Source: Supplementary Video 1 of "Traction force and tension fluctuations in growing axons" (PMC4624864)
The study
The authors culture dorsal root ganglion neurons from newborn (P0-P1) rats on soft, laminin-coated polyacrylamide gels containing fluorescent beads. They compute the stresses that advancing growth cones exert on the gel from the bead displacements.

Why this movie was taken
It is an example of automatic tracking of local stress peaks (Imaris software) in high time-resolution data. No drug or genetic treatment is mentioned. The single panel is a computed map, not a direct image of the cell: grey level most likely represents traction stress magnitude, brighter meaning higher stress (inferred; no intensity scale is given). Red spheres mark the stress peaks identified by the software; they are not a biological label. The cell outline is not drawn. Scale bar 10 µm. High time-resolution images were taken every 1 or 2 s (2 s for the lifetime data; recordings 1800 s long). No clock is printed, and only about half of the 901 frames are distinct, so the real time per movie frame is uncertain.

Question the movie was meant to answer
Where are local stress peaks detected, and how do their position, brightness and number behave over time?

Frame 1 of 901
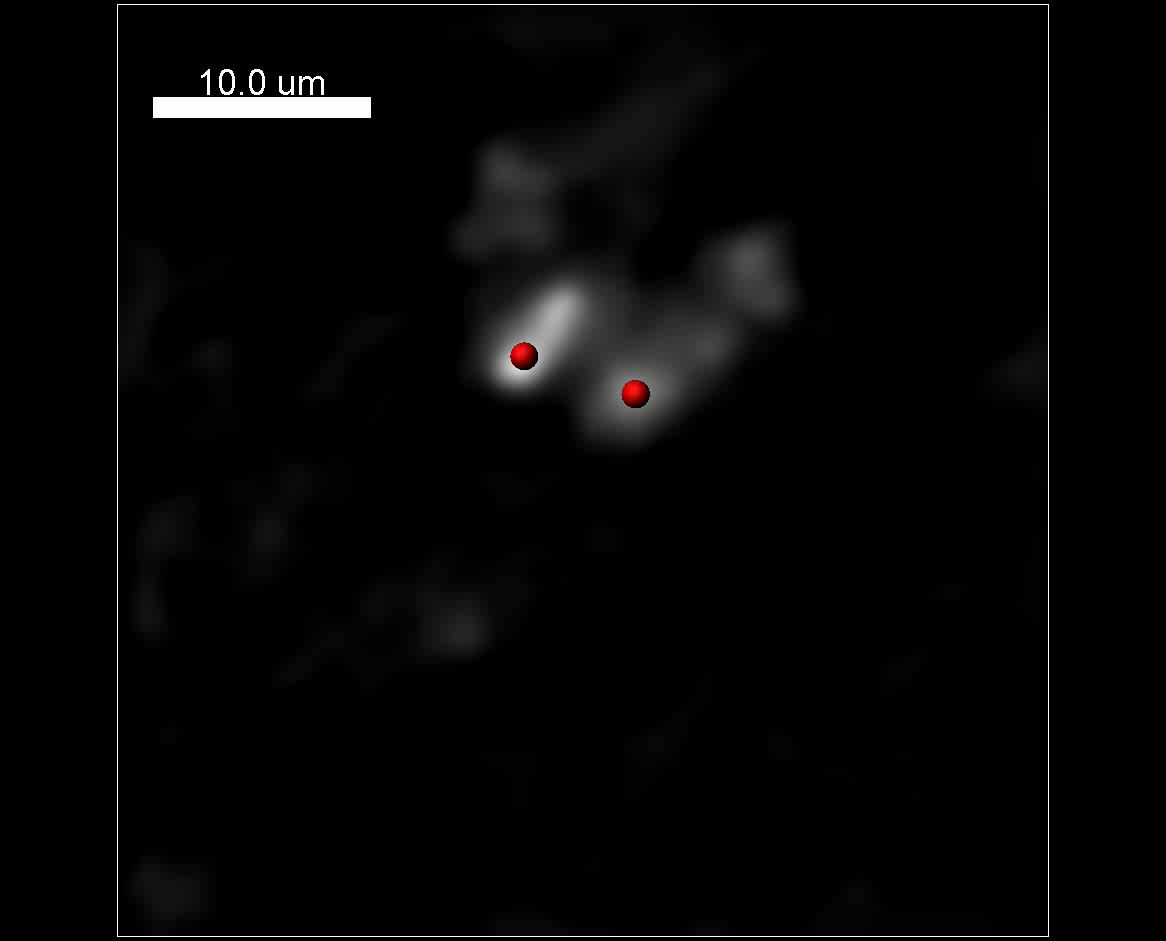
A sensory axon's growth cone is pulling on its soft substrate at a few discrete sites rather than evenly beneath itself. In growth cones generally, actin polymerises at the leading edge and flows rearward, driven by that assembly and by myosin II. Where integrins bound to laminin couple to this flow through clutch proteins such as talin and vinculin, the flow drags on the gel and the resistance can support advance. Load should rise while a clutch holds and fall when bonds slip or myosin pull weakens, so the lifetime of a stress peak reports, indirectly, how long adhesion and pulling persist together. The movie tests this by following individual peaks.

At the start, traction is concentrated in two neighbouring patches, each with one detected peak, about 5 µm apart. One is a strong, elongated patch; its partner is broader and weaker. Their long axes are roughly parallel, which probably reflects pulling along a shared direction, although the map shows magnitude only and the cell outline is not drawn. Weaker patches beside them carry no marker, so they may be minor adhesions below the detection criterion. The faint, scattered signal farther away is probably mostly noise in the bead-displacement calculation.

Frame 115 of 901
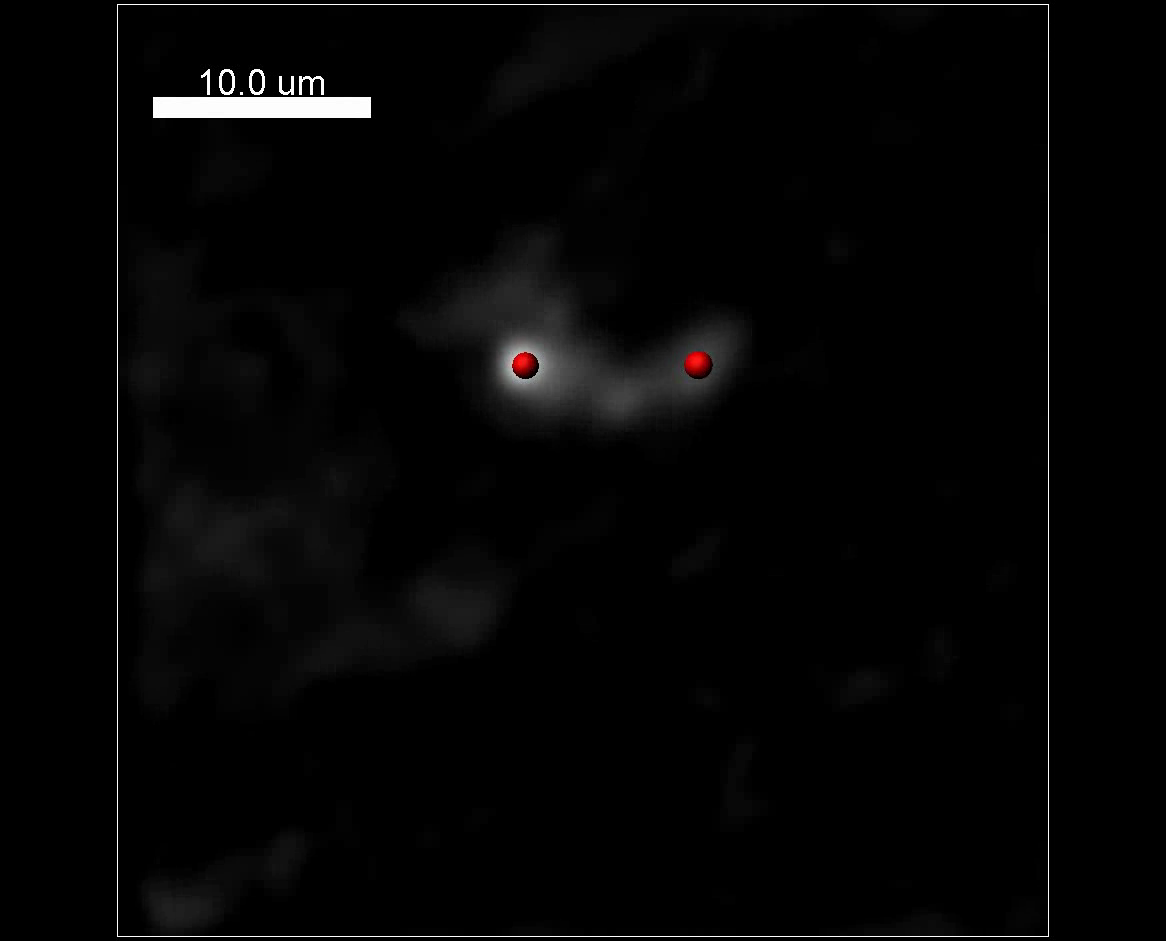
The growth cone has narrowed its strongest pull to one persistent site while load beside it is lost and redistributed. The strong elongated patch first holds high stress at both ends, which briefly carry separate markers about 2.4 µm apart. The far end then loses its marker and weakens, leaving a compact focus whose peak has moved less than about 0.5 µm. Clutches there probably kept holding, or were replaced in place, while those at the other end slipped or lost actin pull. A uniform drop in myosin activity would not easily explain such selective loss, although grey levels could be rescaled between frames.

The partner is less stable. The weak patch beside it briefly gains a marker, then a second peak builds in the ridge between them. Partner and ridge peak both fade, and for a time only the strong site is detected. The weaker peak now marked about 8 µm from the strong one lies within about 1 µm of that earlier ridge peak, with low stress bridging it to the strong site. This looks more like an adhesion losing and regaining load in place than one adhesion sliding, but the map cannot prove it.

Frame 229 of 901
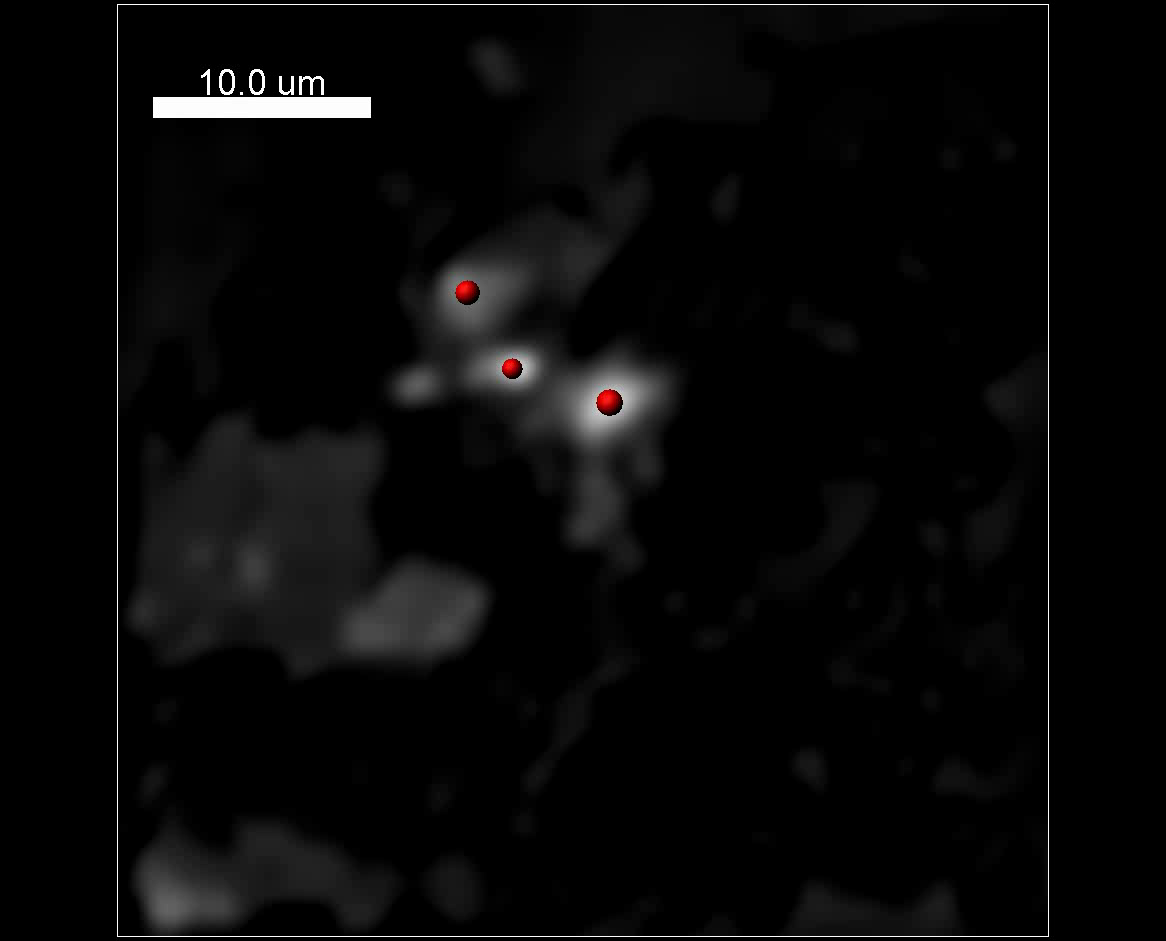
The growth cone has stopped relying on one dominant pulling site and now spreads traction over several. For most of this interval the strong site held within about 0.3 µm while load beside it was reorganised: the weaker peak about 8 µm away drew in, the distal stress faded, and a peak settled 4–5 µm from the strong site, where the earlier bridge already had a weak local maximum. That favours load passing to an existing adhesion over one adhesion sliding, though some inward drag remains possible.

The balance then shifted quickly. The long-held site shrank and moved about 0.5 µm, its neighbour came to match or exceed it, and a third peak was marked about 4 µm away. Background brightened too, so if each map is scaled to its own maximum, the old site probably lost traction as clutches slipped or local actin pull weakened, and its neighbours may have gained little in absolute stress.

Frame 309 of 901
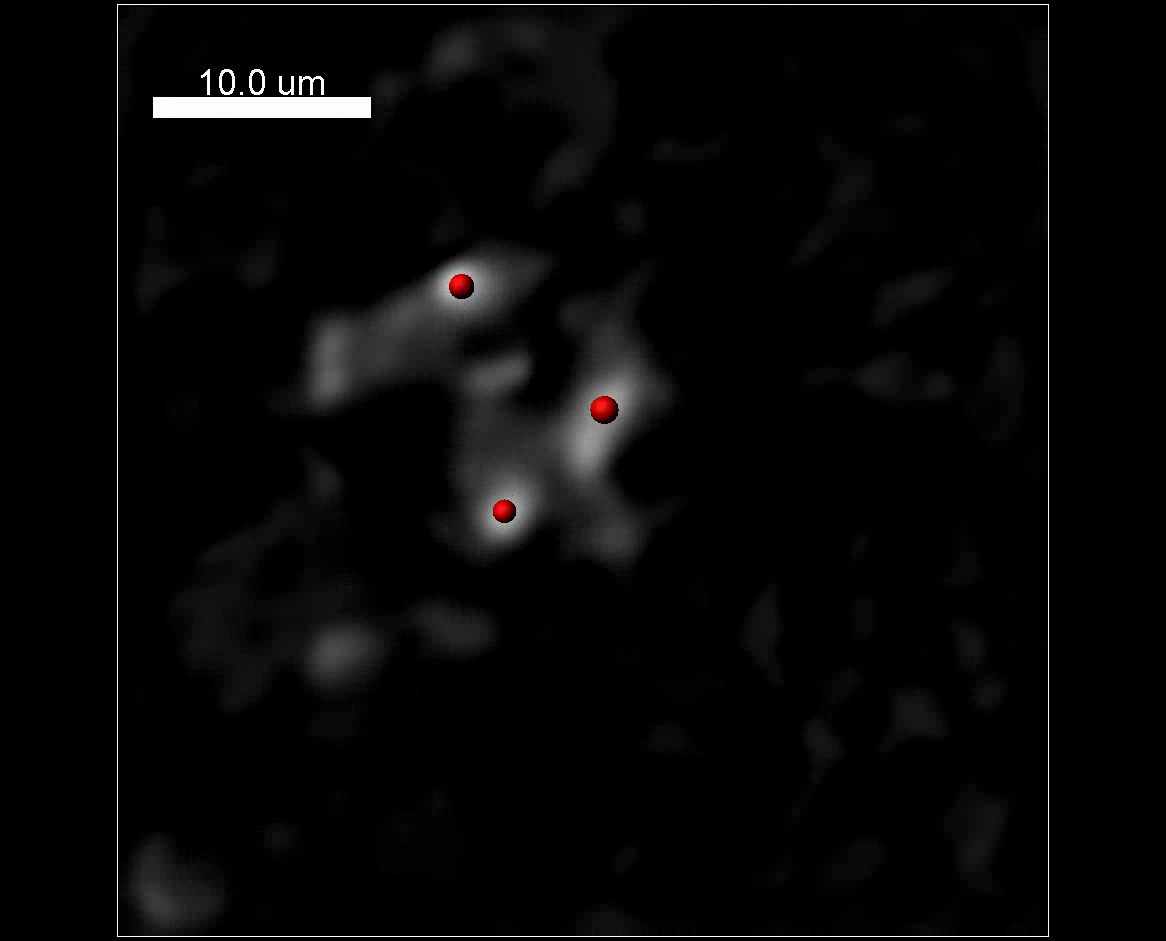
The growth cone has now handed its pull from the old, long-held site to newer ones. That site shrank to a small focus and then lost its marker, yet weak stress remains within about 1 µm of it. Most of its clutches probably slipped or lost actin drive while a few still hold, rather than the whole adhesion detaching.

Meanwhile the third peak strengthened until it roughly matched the neighbour. One rescaling applied to a whole map cannot make two unequal peaks equal, so this is a real relative gain. Both moved less than about 0.5 µm, suggesting local reinforcement.

Late in the interval a new peak was marked about 6.5 µm from both the old site and the neighbour, where a weak focus had appeared shortly before. Load probably built in place on a new or previously weak adhesion. Total force may not be conserved between sites, so direct load transfer is unproven.

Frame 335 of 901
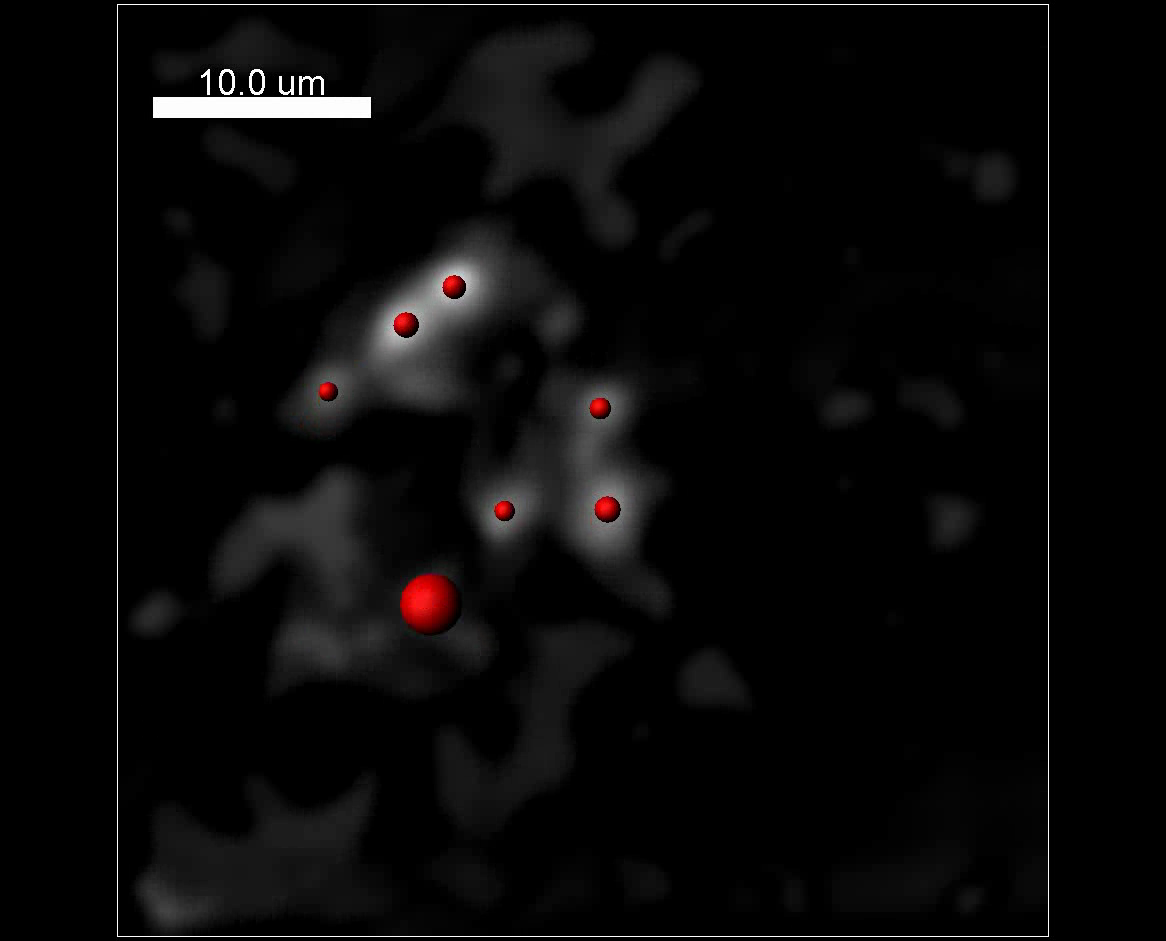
The growth cone is now spreading its pull over more, closely spaced sites, with marked peaks rising from three to seven. The third peak's elongated patch resolves into two comparable foci about 3 µm apart. The second was already a weaker lobe, so load probably built on existing clutches there rather than one adhesion sliding.

The neighbour briefly became the strongest site, then weakened, while a peak emerged about 4.5 µm away where faint stress already lay and now exceeds it. This relative reversal suggests load redistribution within a shared adhesive region, though independent slip and reinforcement fit equally well. The peak marked last in the previous interval dims but barely moves.

The old site briefly regained its marker before fading almost completely, so its few remaining clutches probably re-engaged and then failed.

The large sphere lies over broad, dim stress where markers come and go. It may be a noise-level detection, so seven peaks need not mean seven adhesions.

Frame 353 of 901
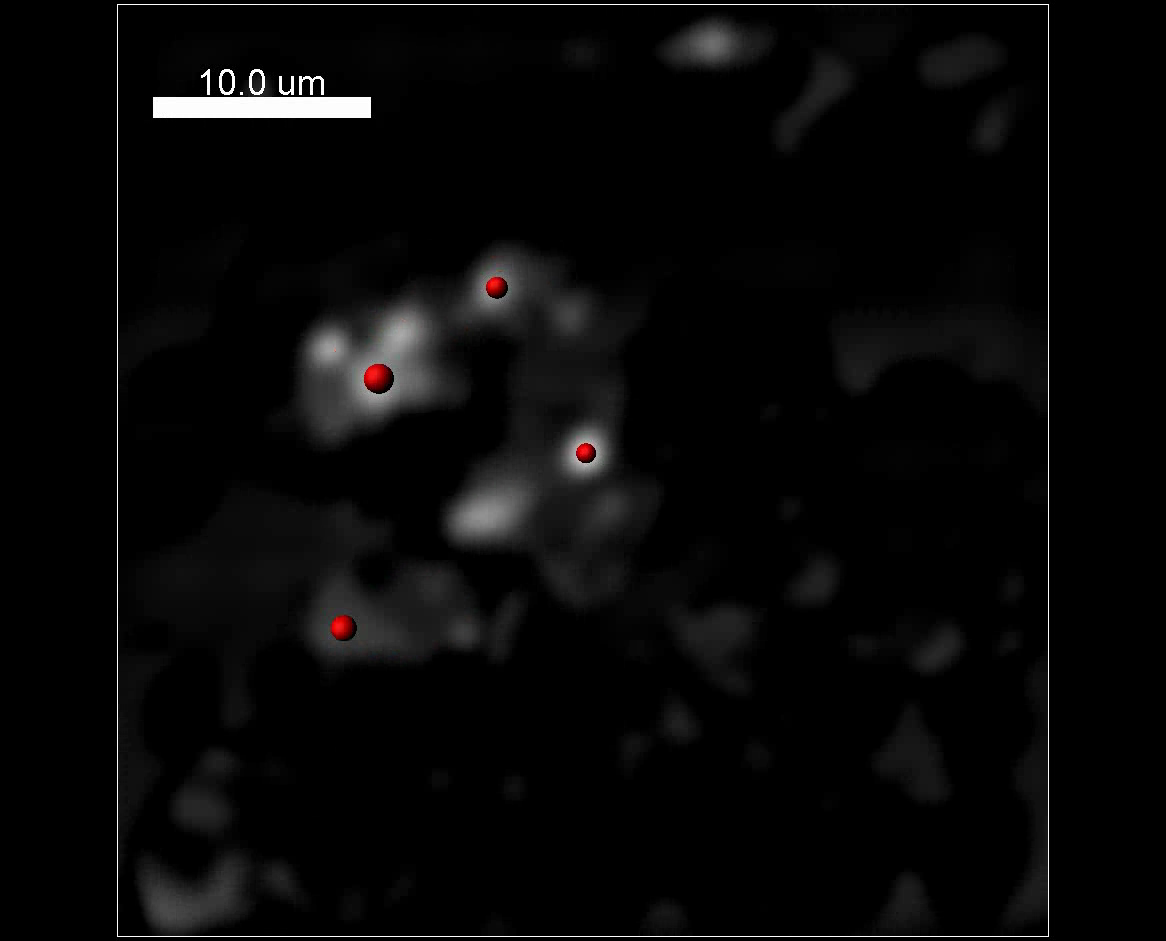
The growth cone has redistributed its pull within the same few adhesive regions rather than moving to new ground. The newer site, which had overtaken the neighbour, held within about 1 µm for most of the interval, then lost nearly all its stress within three movie frames. Meanwhile a compact focus about 2.5 µm away became one of the strongest. It had been an unmarked lobe between that site and the neighbour, so its gain probably reflects clutches already engaged there; a sudden multi-bond slip could explain the loss, though so short a drop may be brief.

The paired foci also reorganised: the focus farther from the small outlying patch weakened, while stress became concentrated in a cluster of several lobes between the pair and that patch. Drag of loaded adhesions or local reinforcement could explain this; without a cell outline, inward cannot be told from outward.

Markers fluctuate, reaching seven again just before the end and then dropping to four, but some bright patches lack one, including the persistent central site, so marker loss need not mean adhesion release. The broad dim region recurs, suggesting possible weak traction, but its wandering marker is unreliable.

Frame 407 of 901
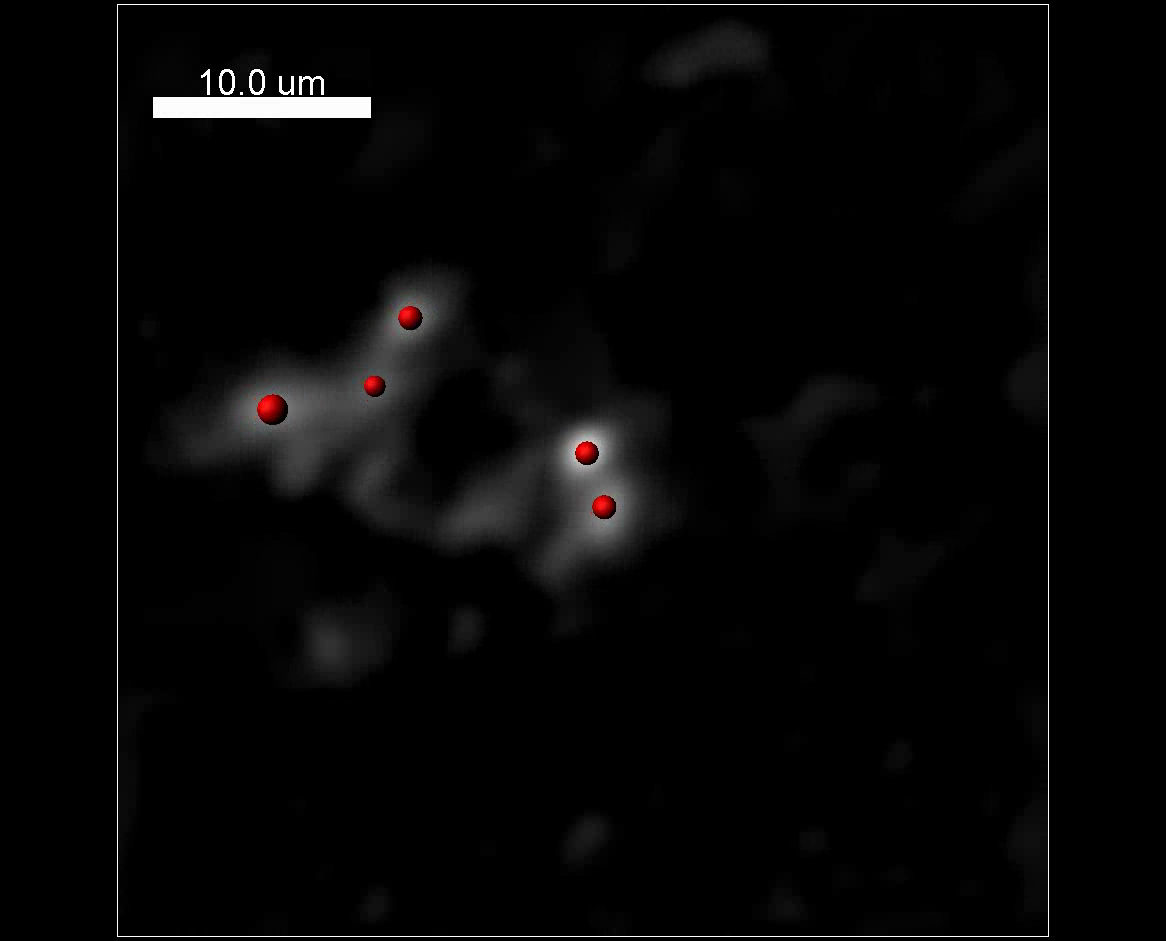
The growth cone keeps one anchor firmly loaded while its pulling sites turn over around it. The compact focus that recently became dominant moves only about 0.3 µm and is the brightest or among the brightest sites for nearly the whole interval, apart from an early dip of a few frames when the multi-lobed cluster outshines it. Its clutches probably keep holding or are replaced in place.

The site about 2.5 µm away, which had lost nearly all its stress, regains a marker within a few frames, loses it, recovers in fluctuating steps and is again a marked peak. Reloading at the same place suggests that clutches slipped and re-engaged on a retained adhesion, though a new adhesion there is possible.

Across the growth cone, the multi-lobed cluster spreads its load: its main peak weakens, while a peak about 5 µm farther out appears, briefly loses its marker and then becomes stronger than the main peak. This favours recruitment or reinforcement of an outer adhesion over drag of the main peak. The marked peak between the cluster and the anchor fades away, and the central patch loses its marker but retains weak stress.

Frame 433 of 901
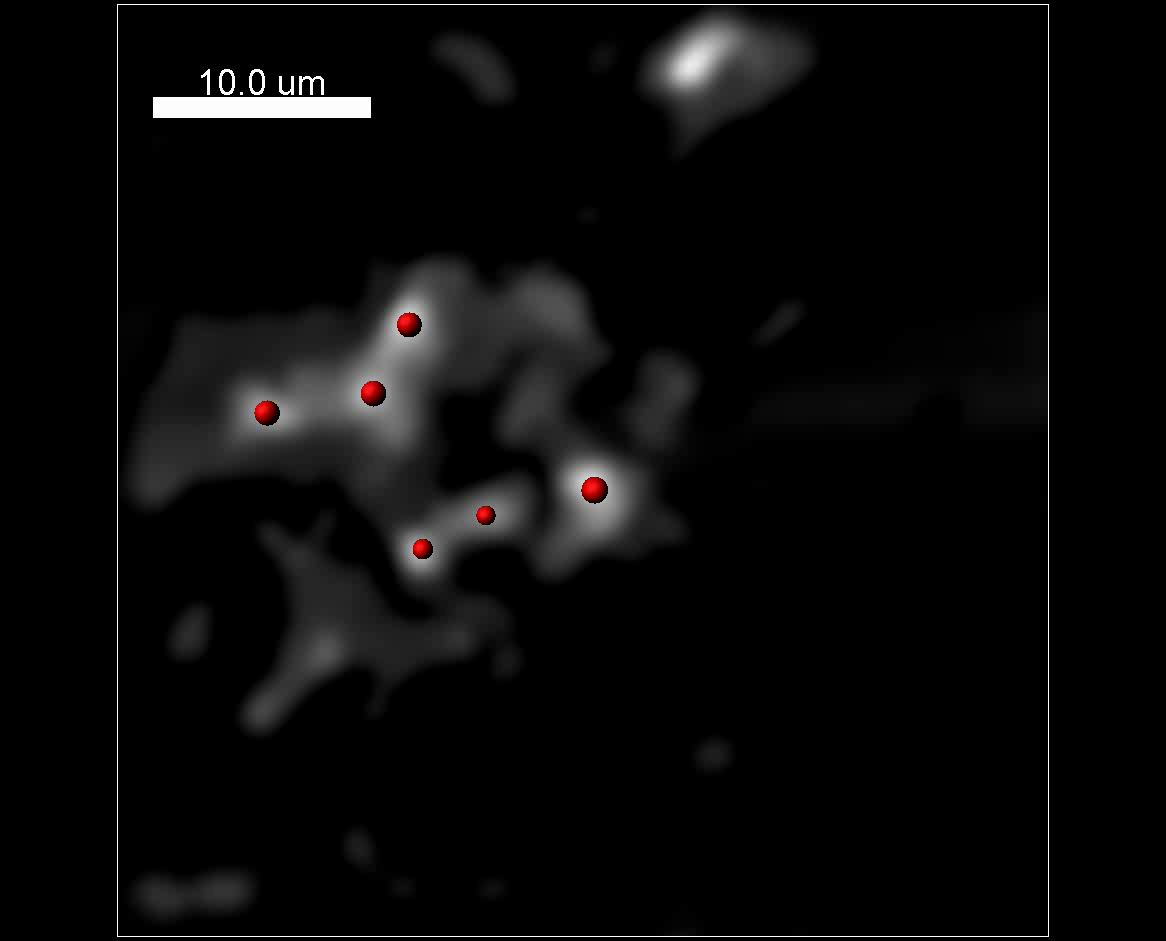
The growth cone has moved its main pull from the anchor to the recovered site about 2.5 µm away. That site first matches, then outshines the anchor, which loses its marker and fades into a single focus. The focus then shifts about 1 µm back toward the anchor's position. The anchor's clutches probably slipped while its neighbour's reinforced; the later shift could be adhesion sliding or remaining anchor clutches taking load again.

Between the two sides, the weak central patch gains load in place, is marked, then weakens as a second peak emerges about 3 µm away and becomes brighter. This fits recruitment or reinforcement of another adhesion. In the multi-lobed cluster, the inner peaks temporarily overtake the outer one, with little movement, so its outward redistribution was not lasting.

A distant unmarked patch brightens persistently in one place. It could be real traction from another process or a displacement artefact, but it cannot be assigned to this growth cone. Diffuse stress also rises, possibly through rescaling.

